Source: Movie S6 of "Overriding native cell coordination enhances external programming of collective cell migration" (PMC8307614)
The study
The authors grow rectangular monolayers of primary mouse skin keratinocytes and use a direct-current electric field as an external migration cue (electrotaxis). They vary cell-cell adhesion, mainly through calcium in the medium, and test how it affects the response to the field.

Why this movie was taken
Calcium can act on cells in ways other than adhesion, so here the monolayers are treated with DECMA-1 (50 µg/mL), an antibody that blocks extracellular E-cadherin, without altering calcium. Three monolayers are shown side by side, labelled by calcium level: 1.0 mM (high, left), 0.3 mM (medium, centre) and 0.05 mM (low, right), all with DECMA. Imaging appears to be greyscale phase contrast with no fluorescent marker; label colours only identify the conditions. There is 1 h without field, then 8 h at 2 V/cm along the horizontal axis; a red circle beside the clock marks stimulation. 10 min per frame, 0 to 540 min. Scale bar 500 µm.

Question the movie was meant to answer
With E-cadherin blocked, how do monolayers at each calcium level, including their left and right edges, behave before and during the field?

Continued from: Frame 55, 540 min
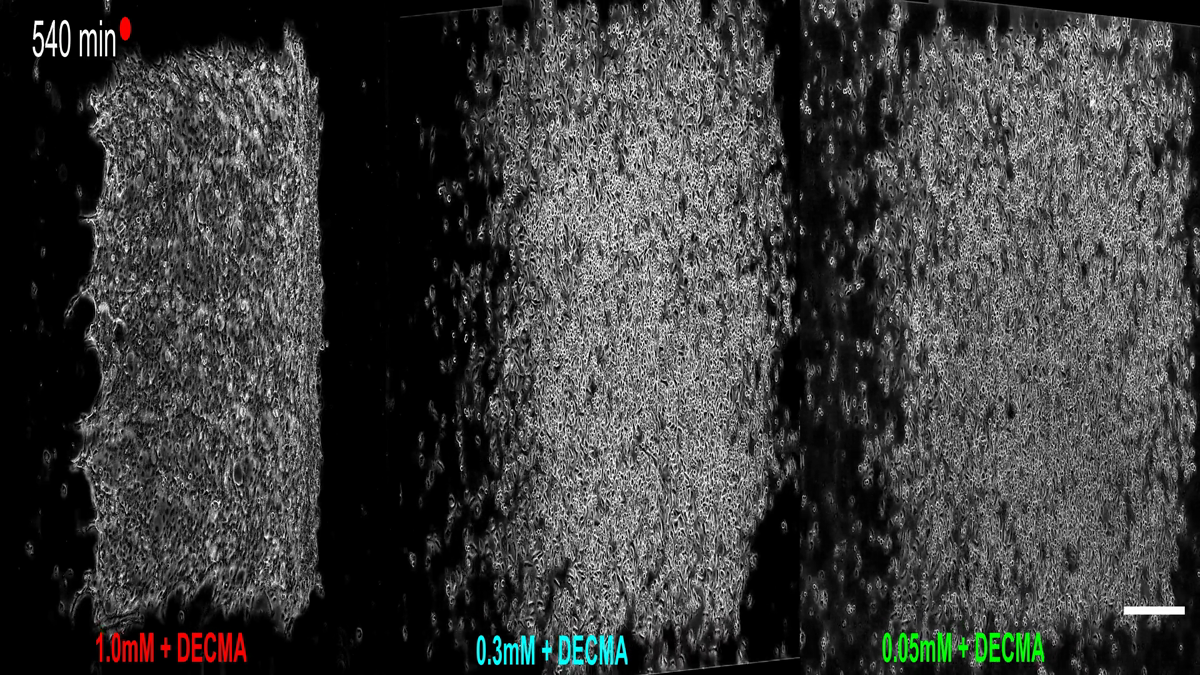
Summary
Each keratinocyte senses the field and crawls, but its neighbours, above all at the margins, decide how far that steering moves the tissue. DECMA-1 should block E-cadherin binding, while calcium may still support other junctions. By 70 min, after almost no field exposure, the 0.3 and 0.05 mM sheets had loosened outward and the 1.0 mM sheet had barely moved. Within about 40 min of field, cells inside all three sheets moved rightward at about 1.6 µm/min, probably toward the cathode, although the electrodes are not marked.

The lower-calcium cells migrated as loose crowds. Over the whole movie the 0.3 mM front advanced about 750 µm and its rear about 620–680 µm; the 0.05 mM front advanced about 930 µm and its diffuse rear only about 425–475 µm. Their interiors hardly slowed until the last two hours, when the sparse rears lagged. At 1.0 mM the sheet stayed coherent. Its front gained only about 185 µm while its scalloped rear withdrew about 435 µm, so it narrowed by about 250 µm. Its interior fell from about 1.6 to 0.75 µm/min. Because these cells first moved as fast as the others, slow motility does not explain the lag; adhesion that survives DECMA-1, holding the margin, is the likely cause.

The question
The movie answers most of it. Before the field, the 0.3 and 0.05 mM edges crept outward on both sides without shared direction, while the 1.0 mM edges held (0 to about 60 min). During the field, both edges of the lower-calcium sheets moved rightward (140, 280, 420 and 540 min). At 1.0 mM the left edge withdrew strongly, while the right edge stayed put until 140 min and then crept (210–540 min).

Steering with E-cadherin blocked is therefore clear at low and medium calcium; at high calcium the interior steers but the front largely holds. In the paper's companion movie of untreated sheets (Movie S2), the 1.0 mM interior moves at only about 0.2–0.6 µm/min and its front ends slightly behind its start. The untreated 0.3 mM sheet drives its interior at about 1.4 µm/min against a front that gains only about 125 µm. DECMA-1 thus appears to make each of these sheets behave like an untreated one at lower calcium. These are single sheets in separate recordings without a control antibody, so the comparison is suggestive, and how complete the block was stays unknown.

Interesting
First, at 1.0 mM the middle cells outrun both margins and pack into dense streams parallel to the front, and the upper leading corner extends across the field (from 210 min, clearest at 420 and 540 min). The interior probably presses on a slow margin, slides along it, and is braked by it. The crowding is clear, but pressure as its cause is uncertain; traction and stress maps, or ablating the front, would test it.

Second, the 1.0 mM rear retracts into smooth scallops between slow points (280–540 min), and one bridging strand snaps at 440–450 min. Tension probably spans connected cells between adhesive anchors. I am fairly confident of tension, less of anchors. Laser cutting, paxillin imaging, and blocking E- and P-cadherin together or disrupting desmosomes would test this; in the companion movie with PCD-1, an antibody that should block P-cadherin, the 1.0 mM sheet still stays cohesive and its front draws back.

Third, the 0.05 mM front travels about twice as far as its rear, which sheds stragglers, so this sheet lengthens strongly along the field; at 0.3 mM lengthening is modest. Cells may differ in sensing, speed or attachment, or free space may help the front. Lengthening is clear, but its cause is open. Tracking single cells by starting position, then comparing sparse cells and reversing the field, could separate these.

